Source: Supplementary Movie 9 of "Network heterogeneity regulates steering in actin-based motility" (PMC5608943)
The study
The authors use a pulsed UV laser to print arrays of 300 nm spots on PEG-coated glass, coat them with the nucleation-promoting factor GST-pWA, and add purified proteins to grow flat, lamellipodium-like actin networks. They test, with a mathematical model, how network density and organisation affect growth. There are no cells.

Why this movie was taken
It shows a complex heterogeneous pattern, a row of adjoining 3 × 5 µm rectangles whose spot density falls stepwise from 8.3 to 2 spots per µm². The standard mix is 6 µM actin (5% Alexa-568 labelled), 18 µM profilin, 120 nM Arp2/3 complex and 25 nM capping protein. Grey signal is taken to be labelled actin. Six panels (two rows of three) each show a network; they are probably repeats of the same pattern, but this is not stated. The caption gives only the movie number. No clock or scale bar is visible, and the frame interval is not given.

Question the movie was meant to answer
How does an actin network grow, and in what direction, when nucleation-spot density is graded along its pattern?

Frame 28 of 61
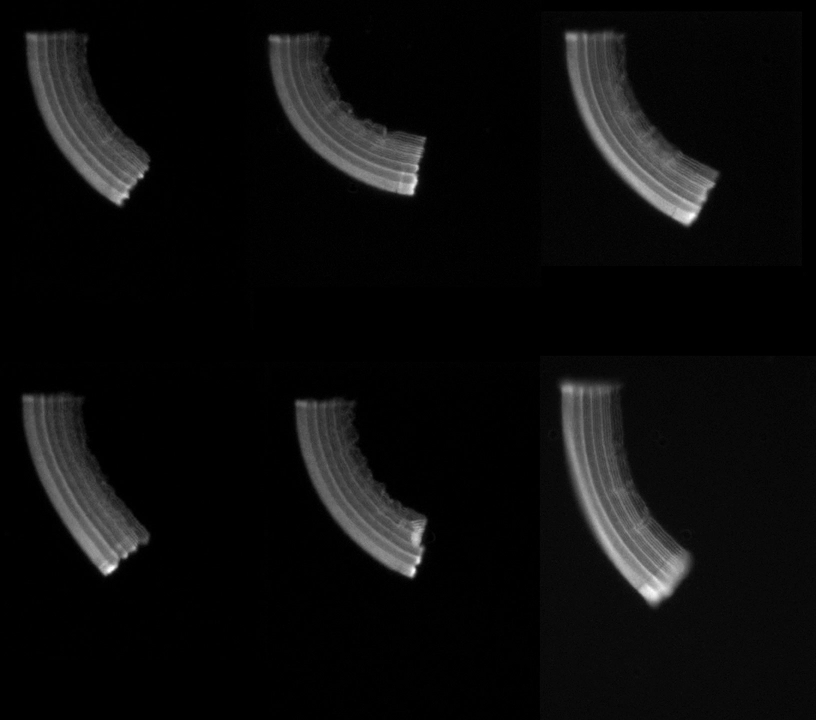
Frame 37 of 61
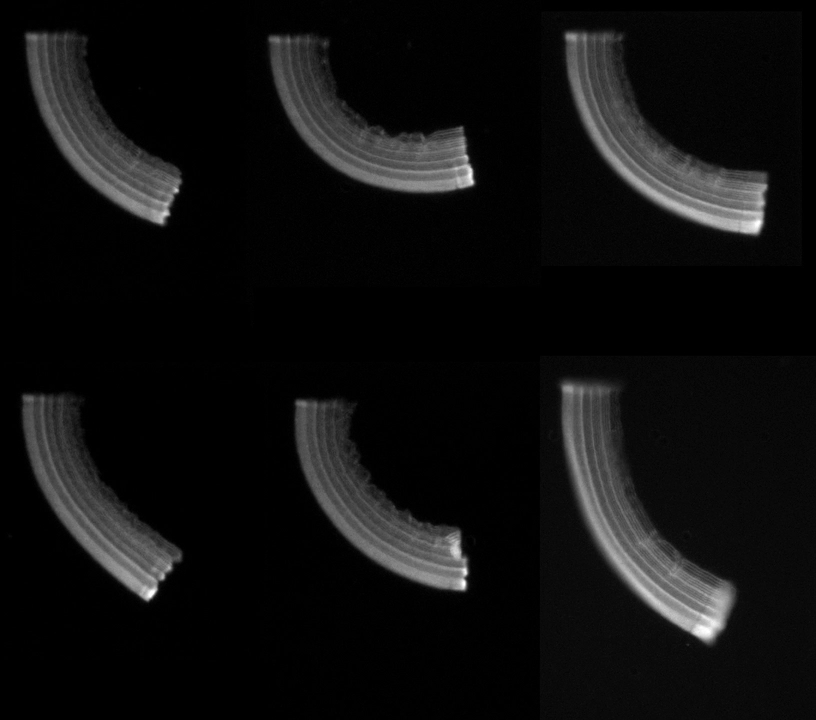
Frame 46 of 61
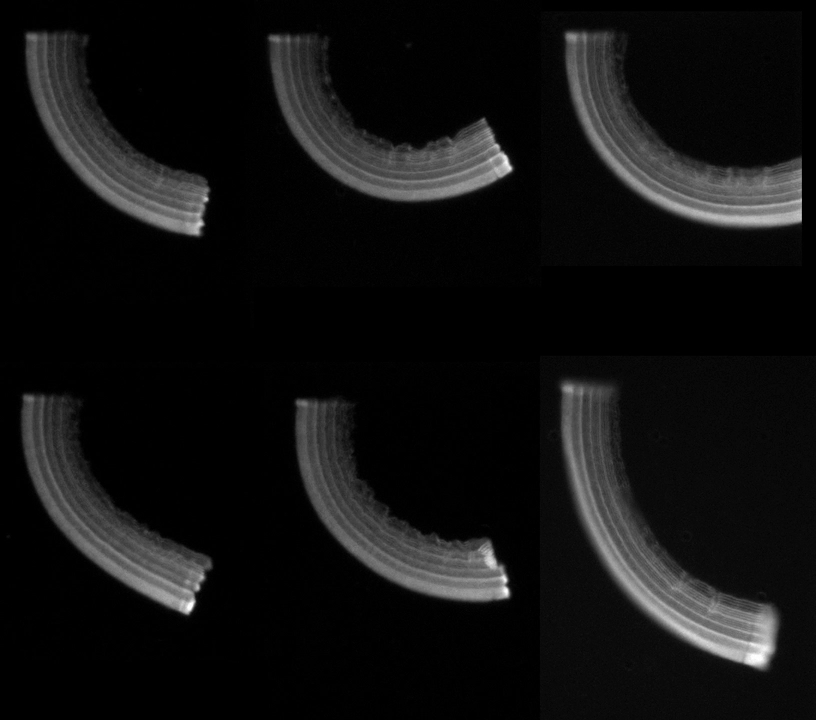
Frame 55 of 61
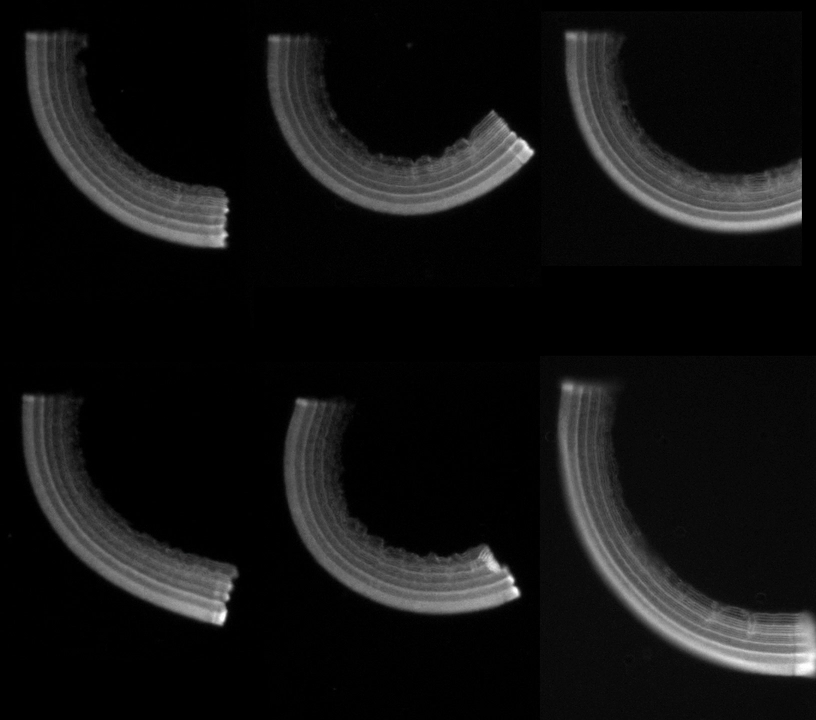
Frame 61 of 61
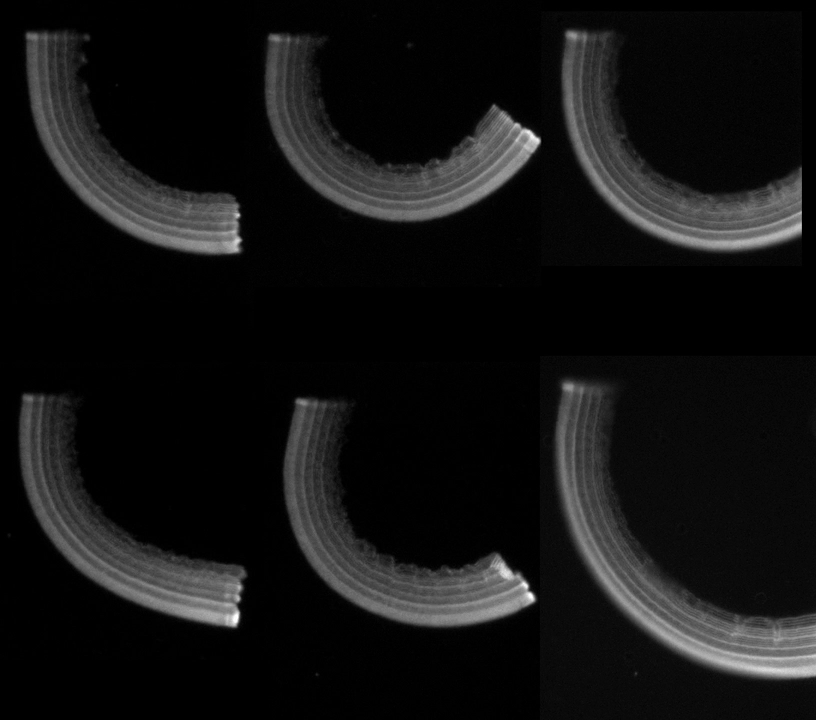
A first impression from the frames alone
Old end stalls and pivots while the base keeps growing and bows out, then the end jumps free. Frames show the old end almost stationary from about frame 49 while it keeps rotating on the spot. New actin makes the base swing past the dense edge of the pattern. At frame 61 the end moves forward in one step and the bow partly relaxes. Inference: one small contact with the glass held the end and acted as a pivot, and the newly made root was the soft element that stored bend. Insertion continued against this load, so the sheet seems to buckle before polymerisation stalls. A mechanical load at the old end can therefore override the direction set by graded nucleation. The release is a single event in one network.

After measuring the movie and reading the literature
Snagged actin sheet keeps growing and bows out
In one of six actin sheets, the far end almost stopped moving while new actin was still added at the other end at the usual rate, so the sheet bowed sideways and partly straightened when the end moved again.

In this assay actin is added at a printed line and the finished sheet is pushed away, old end first. On a graded pattern it grows as an arc, and the old end moves about as far per interval as the sheet lengthens.

In 1 of 6 networks, the lower middle one, that match breaks. The movie holds 21 distinct images, each stored three times. The old end moves 15-20 px per step to frame 43, slows to 1.5 px by 55-58, then moves 16 px in the last step. That last step is of normal length, so 'jumps free' overstates it. Growth did not slow: over frames 46-58 this network gained 68 px of outer edge against 53 and 49 px in two neighbours, a slightly larger lead than before.

The sheet bowed instead. Its base tilted 15 degrees and bulged 18 px past the dense edge while the pattern corner stayed still. Total turn rose by 19.5 degrees per 40 px grown, against 11.8 before, while the neighbours fell to 8-10. At release the turn dropped by 4.5 degrees despite new growth. The oldest part did not bend; the younger part did. This supports a more compliant younger sheet, but the bend is not confined to the newly made root.

What held the end is untested. The centre of rotation closes in on the tip, but reaches about 10 µm from the outer corner only in the last two stalled steps, and nothing is visible there. A local snag is my best inference. Against it, the upper middle network slows in the same step, and late slowing with mild bowing is common: four other panels tilt 5-6 degrees, a uniform bar in Movie 1 bows with a tip/growth ratio of 0.88, and one in Movie 4 bows by eye. In the lower left network single-step turn reaches 21.5 degrees per 40 px without a stall, so the claim rests on the four-step total. No load or buckling threshold was measured. Steering was not overridden: the extra bend has the same sense as the arc.

A full stall and release appears in 0 of 5 other movies. The source paper does not report it: Fig. 6f appears to show this network before the bow, Supplementary Fig. 9 shows simulations only, and the supplement judges wall friction negligible. The unchanged growth agrees with that for growth rate, though shape was affected. I found no printed example of a held, growing patterned sheet, in a limited search. Bending under an end load is a familiar kind of event, so this is a single, modest case, which a deliberate sticky spot could test.

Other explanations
1. Distributed drag on a long sheet, no discrete contact: 0.20. For: late tip/growth ratios fall in TL (0.67-0.83), BL (0.54-0.85, one step 1.00) and TM (0.4-0.6); mild bows with moving ends in Movies 1 and 4. Against: BM's tenfold stop and one-step recovery.
2. Shared flow or mechanical disturbance: 0.10. For: TM and BM slow together at 43-46 and their earlier steps alternate together; TR sweeps sideways at 58-61. Against: TM does not recover at 61.
3. Stage, crop or display artefact: 0.02. Against: fixed pattern corner, exact triplets, tip fades out before the border.
4. Changed nucleation or monomer depletion: 0.03. It would not stop the old end or give recovery on release.

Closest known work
Nearest opened: PMC5608943 (source). Same sheets, same movie; raises friction and dismisses it as a load. Left as new: one sheet with a nearly stopped end, unchanged insertion, added bend and partial recovery.
PMC12203972 (review, opened by keyword): micropatterned actin and friction in network contraction; no held growing sheet in the passages read.
Abstracts only, not opened: PMC12056559 (simulated motor-driven filaments pinned at one end rotate or beat; here growth, not motors, drives a sheet); PMC3486854 (elastic tails behind ellipsoidal beads; no held tail end); PMC9328760 (branched networks become denser under load; no bending).
From memory, not retrieved: formin-held filaments buckling during elongation (Kovar and Pollard 2004), a single-filament relative.

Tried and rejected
Stage shift (corner fixed). Clipping of the tip by the next panel (fades before the border). First registration stuck at grid values, redone. TM corner at 58-61 and TR and BR after leaving the panel: not used. Movie 1 threshold tracking failed late, replaced (whose first step is invalid). Movie 7 left bar looks bowed by eye but measures under 1 px. Growth slowing at release: not accepted, as the controls' steps are similar (13.7 against 12.0 and 10.7 px) and area gain did not fall. My own first-draft claims of a rigid swing and of unchanged turn per length were contradicted by a check and are withdrawn.

